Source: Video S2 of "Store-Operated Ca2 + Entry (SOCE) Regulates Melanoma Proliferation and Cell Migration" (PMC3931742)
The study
The authors study store-operated calcium entry, in which STIM proteins sense calcium loss from the endoplasmic reticulum and open Orai channels in the plasma membrane. They reduce STIM1 or Orai1 in human melanoma cell lines and test what this does to the cells' behaviour.

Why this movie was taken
It is one of three time-lapse recordings of SK-Mel-2 cells (human metastatic melanoma) used to measure cell motility: control shRNA (Video S1), STIM1 shRNA (this one) and Orai1 shRNA (Video S3). The shRNA was delivered by lentivirus and the cells selected with puromycin. Single panel, transmitted light (looks like phase contrast), no fluorescent marker. Frames were digitized at 15-min intervals; the file repeats frames (360, about 96 distinct). Total duration is not stated, and there is no clock or scale bar. The red and blue ellipses in the first frame are not explained; they may mark cells chosen for tracking.

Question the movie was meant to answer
How do individual STIM1-shRNA cells move over time, and how far do they travel, for comparison with control cells?

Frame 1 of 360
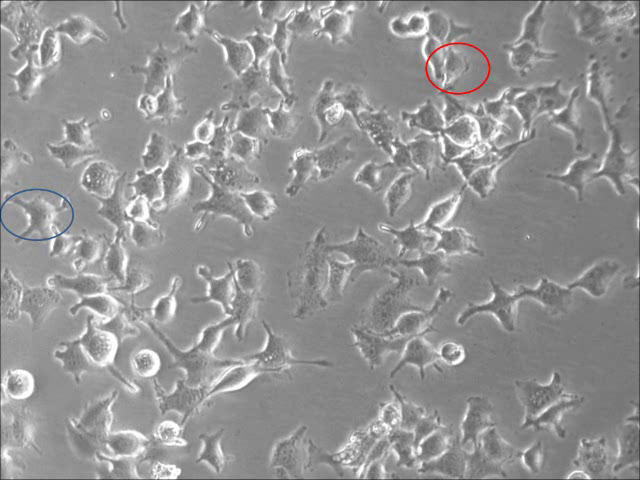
These SK-Mel-2 melanoma cells crawl by pushing out actin-rich protrusions, gripping the substrate through integrin adhesions, then contracting with myosin and releasing the rear. Calcium helps coordinate that cycle: when the endoplasmic reticulum loses calcium, STIM1 normally clusters near the plasma membrane and opens Orai channels. In other migrating cells, this entry influences adhesion turnover and contractility. Here shRNA has reduced STIM1, so the experiment asks whether weaker store refilling and calcium signalling change how far individual cells travel. Neither STIM1 nor calcium is visible; only cell shape and position report the outcome.

At the start, the culture is subconfluent and mostly well attached. Many cells are flat and multipolar, like the circled cell near the left edge, which extends arms in several directions and has no obvious single front. Others are spindle-shaped, with long thin processes that could be exploring ahead or be tails still stuck to the substrate; one frame cannot tell. Many cells touch in chains and clusters, where neighbours may restrict movement, but open substrate remains nearby. A few are round and phase-bright, so they have little spread contact: they may be entering mitosis, loosely attached or dying. Their later division, respreading or fragmentation would distinguish these. Motility itself cannot yet be judged.

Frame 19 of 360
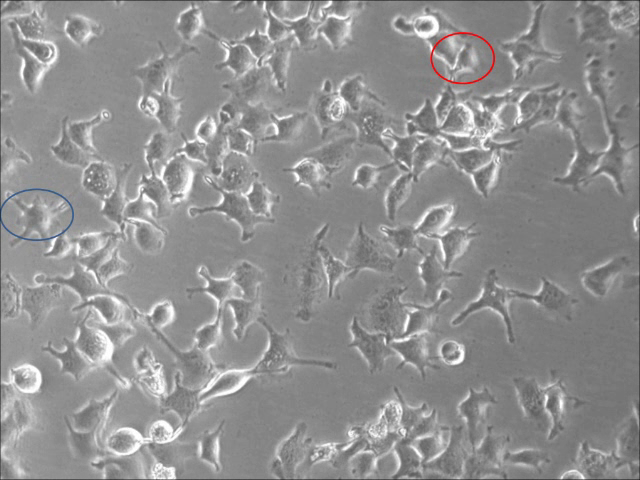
Over two successive samples, these STIM1-shRNA cells remodel their edges more than they travel. Each image is held for nine frames, so this is about 30 minutes if every new image is one 15-minute sample; no elapsed time can be firmer than that. The blue-circled cell reshapes its arms while its body stays put, so protrusion continues without a dominant front to turn it into displacement. Adhesions can still release: a teardrop-shaped cell below it pulls in its long process and becomes compact, and the end cell of the chain at the right loses contact with its neighbour. Myosin contraction probably drives both. Most bodies shift less than a cell length, but without the control this cannot be attributed to STIM1 loss.

One round cell in the lower left elongates, then becomes an irregular, lobed pair. This fits anaphase followed by cytokinesis with cortical blebbing, although death remains possible until the products respread or fragment. The round cell at the left edge stays round. The red ellipse shifts slightly with its cell, supporting its use as a tracking mark.

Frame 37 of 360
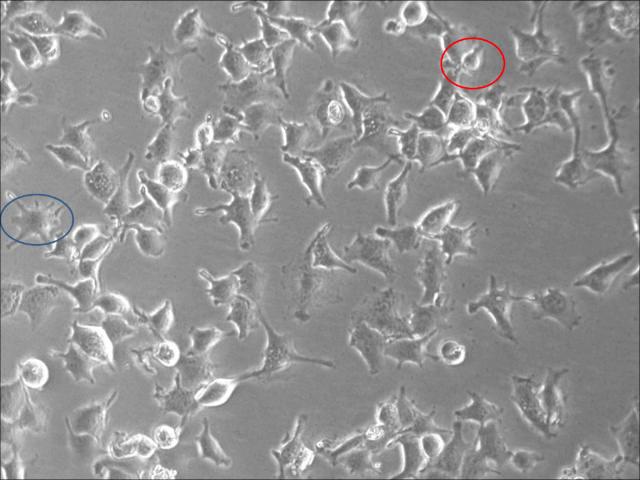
These STIM1-shRNA cells are still remodelling in place, with adhesions releasing faster than bodies advance. The long process running between cells in the lower-left cluster has thinned and lost its continuous span, and the forked cell near the right edge pulls in its longest arms, ending compact but still joined to its neighbour. Myosin contraction with local adhesion release probably drives both. The blue-circled cell exchanges a few arms for many short spikes around its margin, so it still has no dominant front. The red-circled cell narrows and shifts only slightly.

At the bottom left, an oval, rounded cell becomes two lobes with blebs at one end in the last sample, as in cytokinesis; respreading of both lobes would confirm it. Above the lower-left cluster, another oval attached cell rounds into a bright sphere, as expected on mitotic entry, though detachment is possible. The earlier lobed "pair" now looks less like normal division: a granular round cell lies beside a shrunken, irregular remnant, favouring death, although the sampling leaves their identities uncertain. The round cell at the left edge has not divided or respread in about an hour, which a slow mitosis could still explain.

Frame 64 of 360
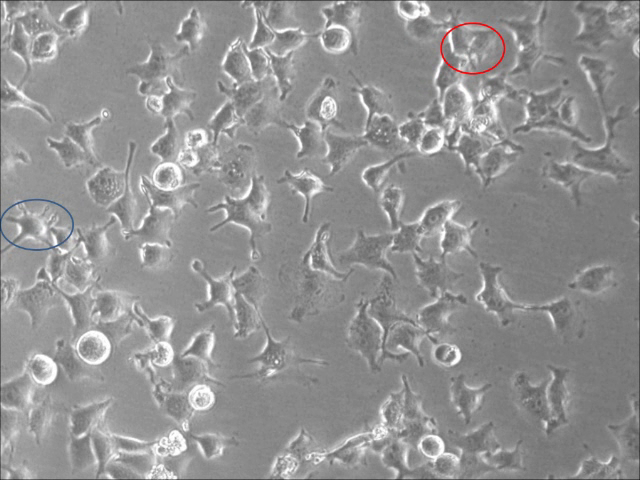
Rounding and division now change these STIM1-shRNA cells more than travel does. At the bottom left, the two lobes of the recently cleaved cell smooth, flatten and lengthen into separate attached cells over three samples, confirming a completed division and quick rebuilding of adhesions. A third round cell touching them keeps its own sphere until the last sample, then becomes granular and blebbed, favouring death.

In the lower-left cluster, a polygonal cell becomes a smooth sphere within one sampling step. This abrupt rounding suits mitotic entry, when adhesions disassemble and the actin cortex stiffens. The nearby lens-shaped cell shortens more gradually, loses its link to the long-armed neighbour and rounds too; it may be entering mitosis or simply detaching. The cell that rounded earlier above this cluster is still undivided after four samples, about an hour, which an ordinary mitosis could still fit.

Among attached cells, the blue-circled cell draws its flat, spiky margin into a compact body with fewer arms, probably by contraction, yet barely shifts. The red-circled cell flattens and its mark moves by less than a cell length. By contrast, the upper-left edge cell stretches into a long spindle, so polarization remains possible despite the knockdown.

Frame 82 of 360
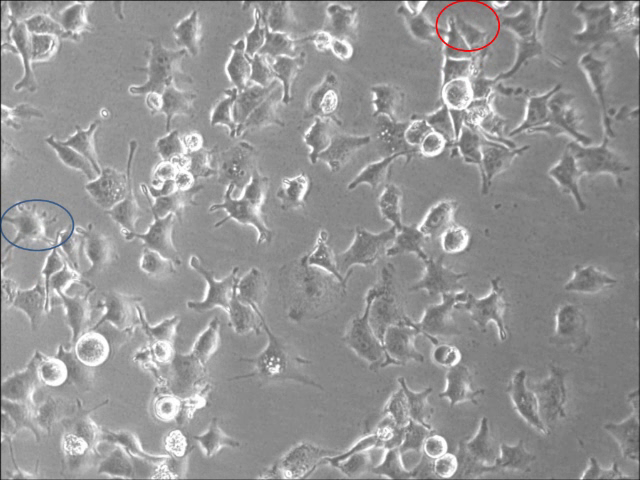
The STIM1-shRNA culture divides again. A round cell at the top centre becomes two bright, touching daughters between the last samples, as expected when an actomyosin ring completes cytokinesis. In the crowded upper-left group, a large sphere gives way to several lobes, which could be division or blebbing. So cells can still divide despite the knockdown, although the movie does not show how much STIM1 remains in each one. Right of centre, an attached cell rounds up, probably entering mitosis, while the two large lower-left spheres stay undivided. A blebbed, granular body appearing near the bottom favours death.

Adhesion release remains more obvious than travel: the long bridge in the right-hand chain breaks, and both cells become more compact. The blue-circled cell flattens again without advancing. The red-circled cell narrows and moves toward the top edge, its largest recent step but still under a cell length. The upper-left spindle shortens or partly leaves view, so its polarity did not visibly yield sustained migration.

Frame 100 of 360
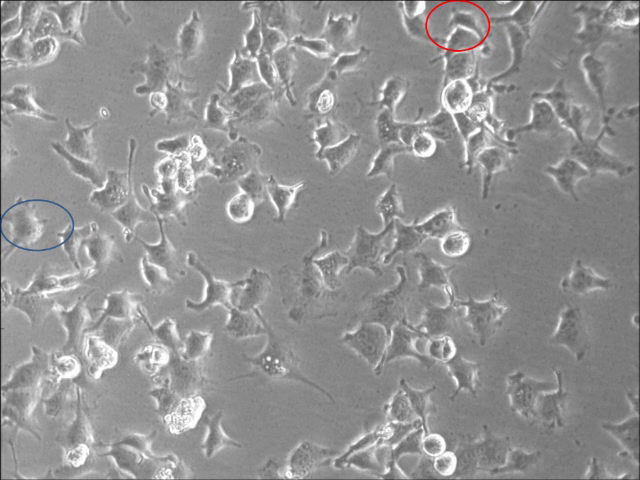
Rounded STIM1-shRNA cells now follow different fates, and death and division both reshape the culture more than crawling does. The larger lower-left sphere is still smooth in the first of these two samples, then becomes a granular, blebbed mass without dividing. That weakens the earlier reading of ordinary mitosis and suggests death, possibly after a stalled mitosis. The bright round cell below it takes a similar course, probably as myosin contraction drives membrane blebbing. Without the control, neither can be blamed on STIM1 loss or shRNA selection.

The paired daughters at the top centre flatten and elongate, confirming a completed division and showing that adhesions can reform within about half an hour. Left of centre, a multi-armed cell retracts into a smooth sphere, probably entering mitosis, while its compact neighbour respreads.

Travel remains limited: the red-circled cell shifts only slightly, and the blue-circled cell loses its spikes almost in place. The granule-rich central cell lengthens a process while its body stays anchored, so protrusion again fails to become displacement.

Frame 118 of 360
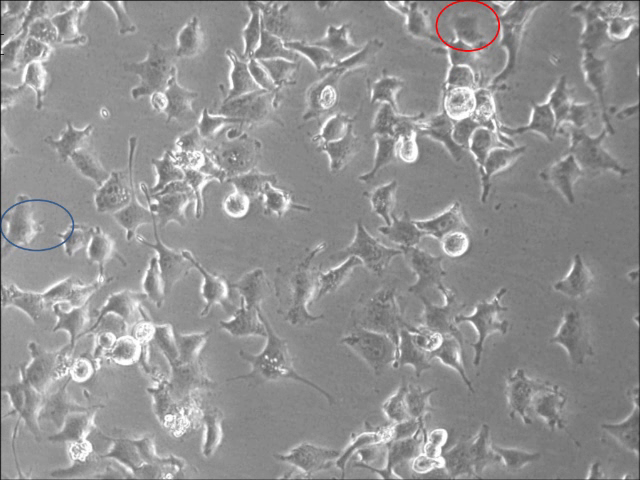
These STIM1-shRNA cells can still rebuild adhesions after rounding. In the crowded upper-left group, some bright lobes flatten into polygonal, armed cells over two samples, about half an hour, and keep spreading, while a granular remnant stays among them. This favours division followed by respreading for some of the earlier lobes, with death of at least one cell. In the lower-left cluster, by contrast, blebbed bodies are replaced by granular fragments and then smooth, swollen spheres with no spread edge, probably late death with membrane failure. The round cells left and right of centre stay undivided, but they rounded only about an hour ago or less, so ordinary mitosis remains possible for both.

A two-armed cell just left of centre withdraws its lower arm, breaks from its neighbour and becomes spindle-shaped behind one long process. Polarity can therefore emerge, perhaps through local contraction, but its body barely advances. The red-circled cell spreads flatter with a small sideways shift, and the blue-circled cell stays in place. Shape changes still outpace travel.

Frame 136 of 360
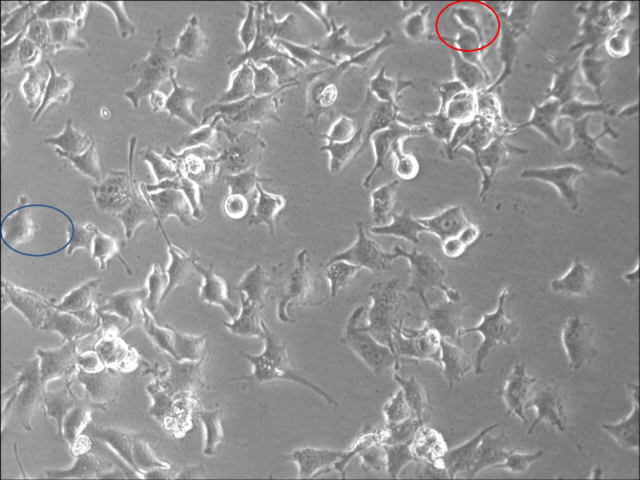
One STIM1-shRNA cell now completes a division. Right of centre, the sphere becomes irregular and lobed by mid-interval, then resolves into two smooth, touching bodies. This fits cytokinesis with cortical blebbing, although respreading is still needed to confirm it. From rounding to two bodies took about six samples, roughly an hour and a half, slower than the top-centre division but not clearly abnormal. The left-of-centre sphere remains undivided.

In the lower-left cluster, the largest swollen sphere elongates and joins a lobed clump, so membrane failure may have come too early as a reading; active blebbing during death seems likelier. At the bottom, smooth lobes become a granular mass, also favouring death.

Left of centre, a cell withdraws a side arm and narrows while its long process becomes thinner and straighter. The process is probably under tension because its far tip still adheres. The red-circled cell narrows into a spindle and the blue-circled cell barely shifts, so shape change still exceeds travel.

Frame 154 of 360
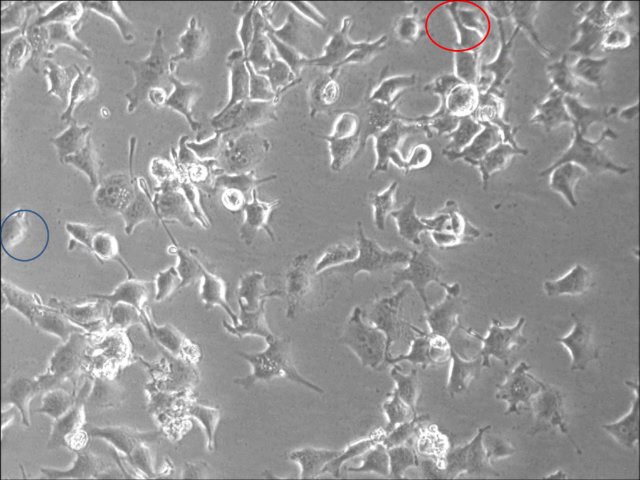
Division and death again change this STIM1-shRNA culture more than crawling does. Right of centre, the paired bodies lose their smooth round outlines and flatten against their neighbour, supporting division and showing that the daughters can begin to respread. In the lower-left cluster, smooth lobes persist through the first of these two samples, then become a granular, blebbed mass, strengthening the reading of death. Beside them, the end of an attached cell contracts into a blebbed mass within one sampling step, so death may also begin directly from a spread state.

Near the blue-circled cell, another cell rounds while keeping a long tether toward the cell below, consistent with mitotic entry or contraction against a remaining adhesion. The left-of-centre sphere still has not divided.

Just below the centre, a compact granular cell elongates and shifts slightly along its neighbour, so some polarized movement persists. The red-circled cell moves sideways and back, cancelling most of its displacement; the blue-circled cell narrows with little travel.

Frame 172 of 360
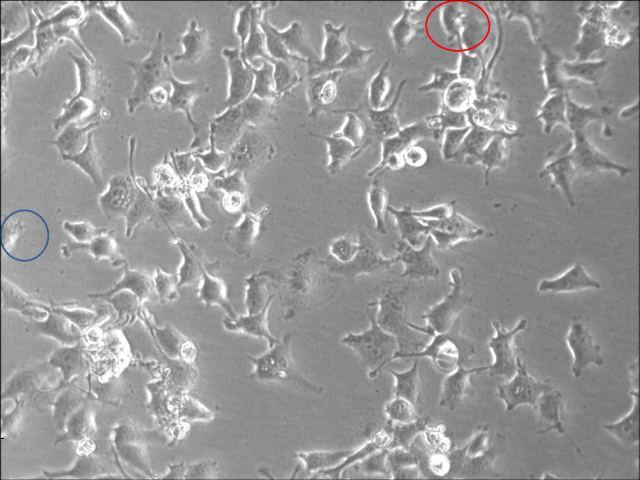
Adhesions now re-form in several rounded STIM1-shRNA cells, but spreading still does not become sustained travel. Right of centre, the paired daughters open into flat, elongated cells within about half an hour and remain spread, confirming that division. Near the blue-circled cell, the tethered round cell flattens and loses its long tether without dividing, so transient contraction now seems likelier than the mitotic entry I suggested.

Above the centre, a comma-shaped cell draws its curved body into a bright sphere beside a smaller round body. This could be rounding with a large bleb or an unequal division. The compact granular cell below it loses its spindle shape and rounds, so its brief polarity does not last.

At the right, two isolated cells lengthen with open substrate around them but barely displace. Crowding therefore cannot be the only restraint; competing adhesions or unstable polarity may contribute. The red- and blue-circled cells also shift only slightly, and the left-of-centre sphere remains undivided.

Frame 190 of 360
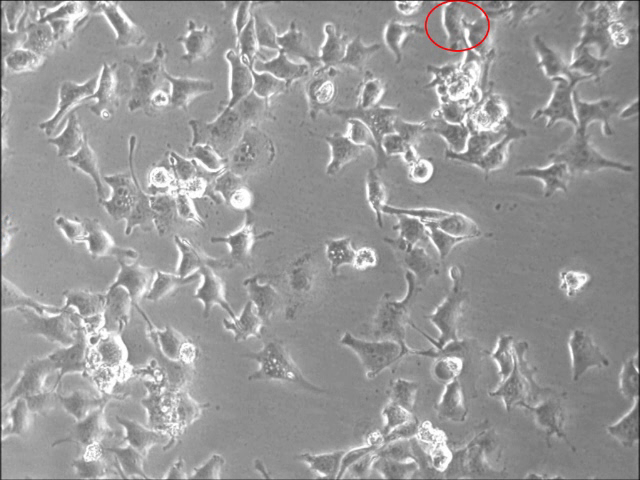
Death now strikes even an isolated STIM1-shRNA cell, so crowding is not required for it. At the right, one of the two lengthened cells stretches into a thin spindle for about half the interval, then collapses almost in place into a granular, blebbed body. Apoptotic myosin contraction with adhesion loss probably drives this. Declining health may therefore have contributed to its poor travel, which I had linked to adhesions or unstable polarity. Near the centre, a flat cell contracts beside its granular neighbour and becomes a similar blebbed body. Below the red-circled cell, a large sphere turns into multiple granular lobes, favouring death, although blebbing cytokinesis remains possible.

Left of centre, the long tensioned process loses its visible far span, probably by breaking or releasing its tip, yet the nearby bodies barely advance. The red-circled cell also shifts little. The blue mark disappears with its cell at the field edge, so that track probably ends through exit rather than proven death.

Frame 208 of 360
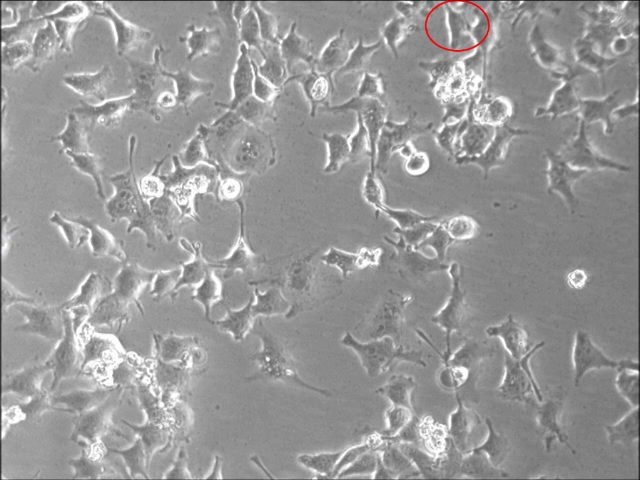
Cells in this STIM1-shRNA culture now extend and lose long processes within a sample or two, yet their bodies still hardly travel. Left of centre, a multi-armed cell sends one process up to the undivided sphere, then becomes triangular as the process thins and straightens, probably under tension between adhesions. In the lower-left cluster, another tether stretches taut before losing its middle span, leaving stubs at both ends; myosin pulling probably broke it. Below the centre, a flat cell withdraws its tall arm without moving toward it.

At the right, the isolated spread cell extends an arm to touch its neighbour at the field edge, so directed protrusion persists. The red-circled cell narrows almost in place.

Right of centre, a lens-shaped cell rounds up beside its neighbours late in the interval, from mitotic entry or contraction. The isolated blebbed body shrinks without respreading, strengthening the reading of death. The granular body beside the broken tether dims and carries a pale blister, possibly late membrane failure.

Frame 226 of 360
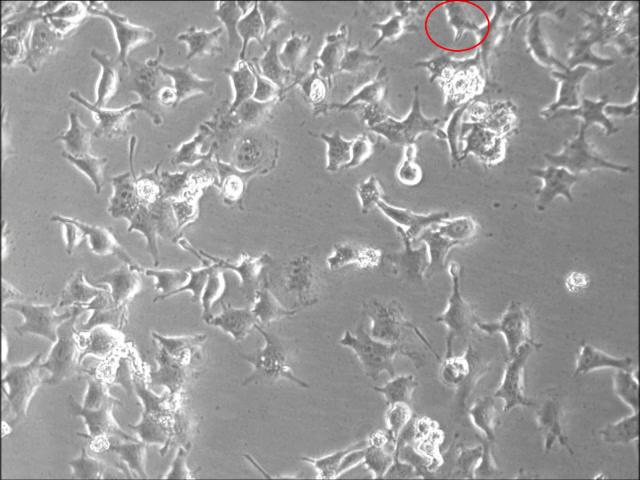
Long processes again release quickly in these STIM1-shRNA cells, and the bodies that held them reshape without sustained travel. Near the centre, the tall bridge joining the upper group to the chain below disappears within one sampling step. The lower cell then becomes compact while the upper cells re-spread into a star-like outline, probably because lost tension lets protrusions re-form elsewhere. Left of centre, the triangular cell also loses its link to the undivided sphere and stretches sideways along its neighbours.

Below the red-circled cell, an attached polygonal cell and the adjoining sphere give way late to a blebbed, granular mass, favouring death. The lens-shaped cell that rounded right of centre now looks flatter and undivided, so transient contraction suits it better than mitotic entry. The unequal pair above the centre persists without respreading, leaving division unproven.

In the upper left, one cell swings from lying sideways to upright with a modest shift. The red-circled cell broadens and grows short spikes almost in place.

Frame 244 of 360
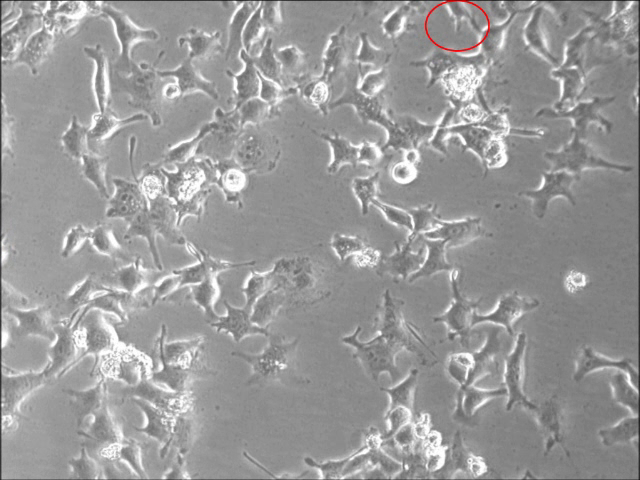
Some STIM1-shRNA cells recover from rounding and blebbing, so a granular look does not by itself mean death. Below the red-circled cell, the blebbed mass compacts, then late in the interval puts out arms and one long, straight process, although bright blebbed bodies remain. At least one cell there is probably alive and re-adhering, so my previous reading of death was too broad; blebbing during division remains possible. Right of centre, the once-rounded lens-shaped cell flattens further, strengthening transient contraction without division.

Tethers keep releasing without sustained travel. Above the lower-left cluster, two neighbours lose their long processes in turn and become compact almost in place. In the lower right, a chain breaks: the upper cell swings toward another neighbour while the lower becomes an upright spindle, probably as tension is redistributed.

The red-circled cell narrows at the field edge, and the left-of-centre sphere and the unequal pair remain rounded.

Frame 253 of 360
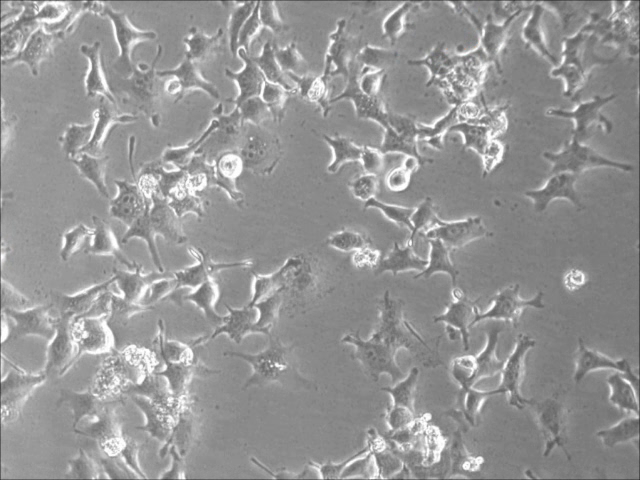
Adhesions in this STIM1-shRNA culture form and fail within one or two samples, and most bodies stay close to where they were. Below the red-circled cell's last position, the long straight process seen earlier is gone and its cells are compact. That re-adhesion was short-lived, probably ended by tip release and contraction. The granular mass just above loses much of its phase brightness as darker lobes appear, so some cells may be flattening again, although fading during death could look similar.

Near the centre, a forked cell draws in its long process, loses its link to the chain below and rounds. On the left, one of a compact pair does the reverse, sending a new arm down to the neighbouring chain. In the lower-left cluster, a flat granular cell contracts, while the multi-armed cell beside it extends toward it.

The red mark disappears with its cell at the field edge, so that track probably ends by exit. The left-of-centre sphere and the unequal pair remain rounded.

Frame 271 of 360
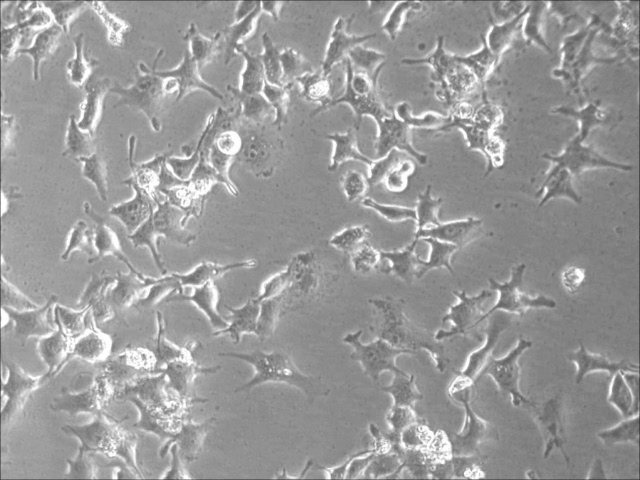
Several STIM1-shRNA cells recover from blebbing, so repeated contraction and respreading now explains more of the granular bodies than death alone. Beside the short chain near the centre, a bright blebbed cell first smooths, then becomes darker and spiky against its neighbour. That weakens my earlier reading of death there. In the lower-left cluster, part of the granular mass gives way early to flat, armed cells, suggesting renewed adhesion, though cells underneath may have been uncovered. By contrast, an attached cell at the upper left abruptly loses its arms and becomes a bright, granular body; contraction or death could explain this.

Some protrusions last longer. On the left, the compact cell's arm lengthens to the neighbouring chain and holds there for most of the interval, yet its body barely advances. The isolated granule-rich cell below the centre lengthens its arms on opposite sides, its body also nearly in place. The left-of-centre sphere shifts by about one diameter without spreading, probably carried by attached neighbours, and remains undivided.

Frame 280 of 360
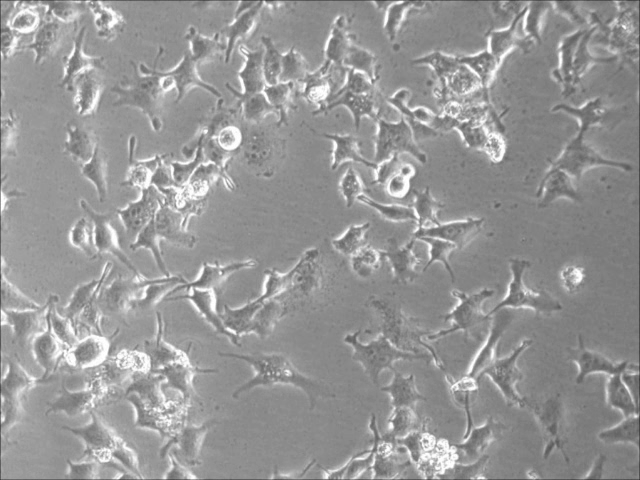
Rounded and contracted STIM1-shRNA cells keep re-adhering, and new processes again bridge gaps without carrying bodies far. Near the unequal pair, a rounded granular cell narrows into a pointed, darker spindle. In the upper-right group, part of the granular mass flattens into dark, attached outlines while one end stays blebbed. Both support recovery from contraction for some cells, though not for all.

Left of centre, a cell in the chain extends its lower process to meet the neighbouring group, and the older arm from the compact pair still holds, now straighter. The pair's other cell draws in its lower arm and rounds against its partner. Above the lower-left cluster, a cell forms a new upright spindle. Next to it, the bright oval cell pulls in its links and becomes more compact, from mitotic entry or contraction.

In the upper left, one cell elongates as the cell below it rounds. The left-of-centre sphere remains undivided.

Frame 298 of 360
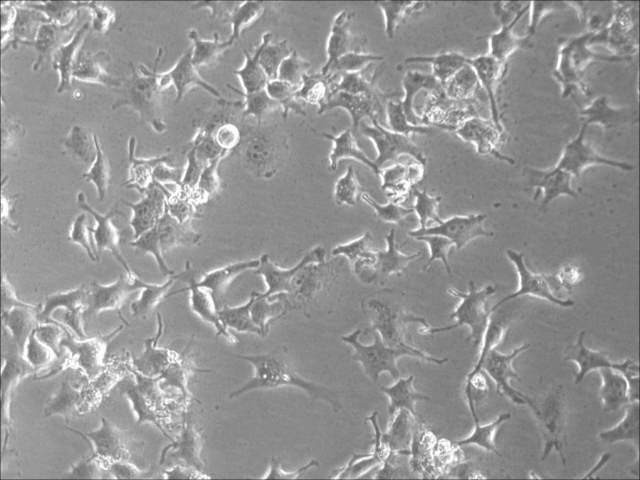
Re-adhesion dominates this interval, as several rounded STIM1-shRNA cells rebuild spread edges without dividing. Above the lower-left cluster, the bright oval cell flattens and sends out an arm within about half an hour, so contraction fits it better than the mitotic entry I suggested. Beside it, a compact blebbed body gives way to a spread-out granular mass, from either respreading or disintegration. The rounded upper-left cell and the blebbed end of the upper-right group also flatten late and extend processes, suggesting that their actin protrusions and adhesions recover.

The unequal pair above the centre changes differently: after roughly three hours as smooth spheres, it becomes a lobed, blebbed clump late in the interval. Death is likely, but respreading could still follow.

At the right, an attached cell trailing a thin tail keeps advancing and lays its flat front edge against the isolated blebbed body, so some protrusion does carry a body forward. Left of centre, a spindle-shaped cell reaches the next group and closes a gap, while the compact pair's rounded cell regrows its lower arm, and these bodies barely advance. The left-of-centre sphere remains undivided.

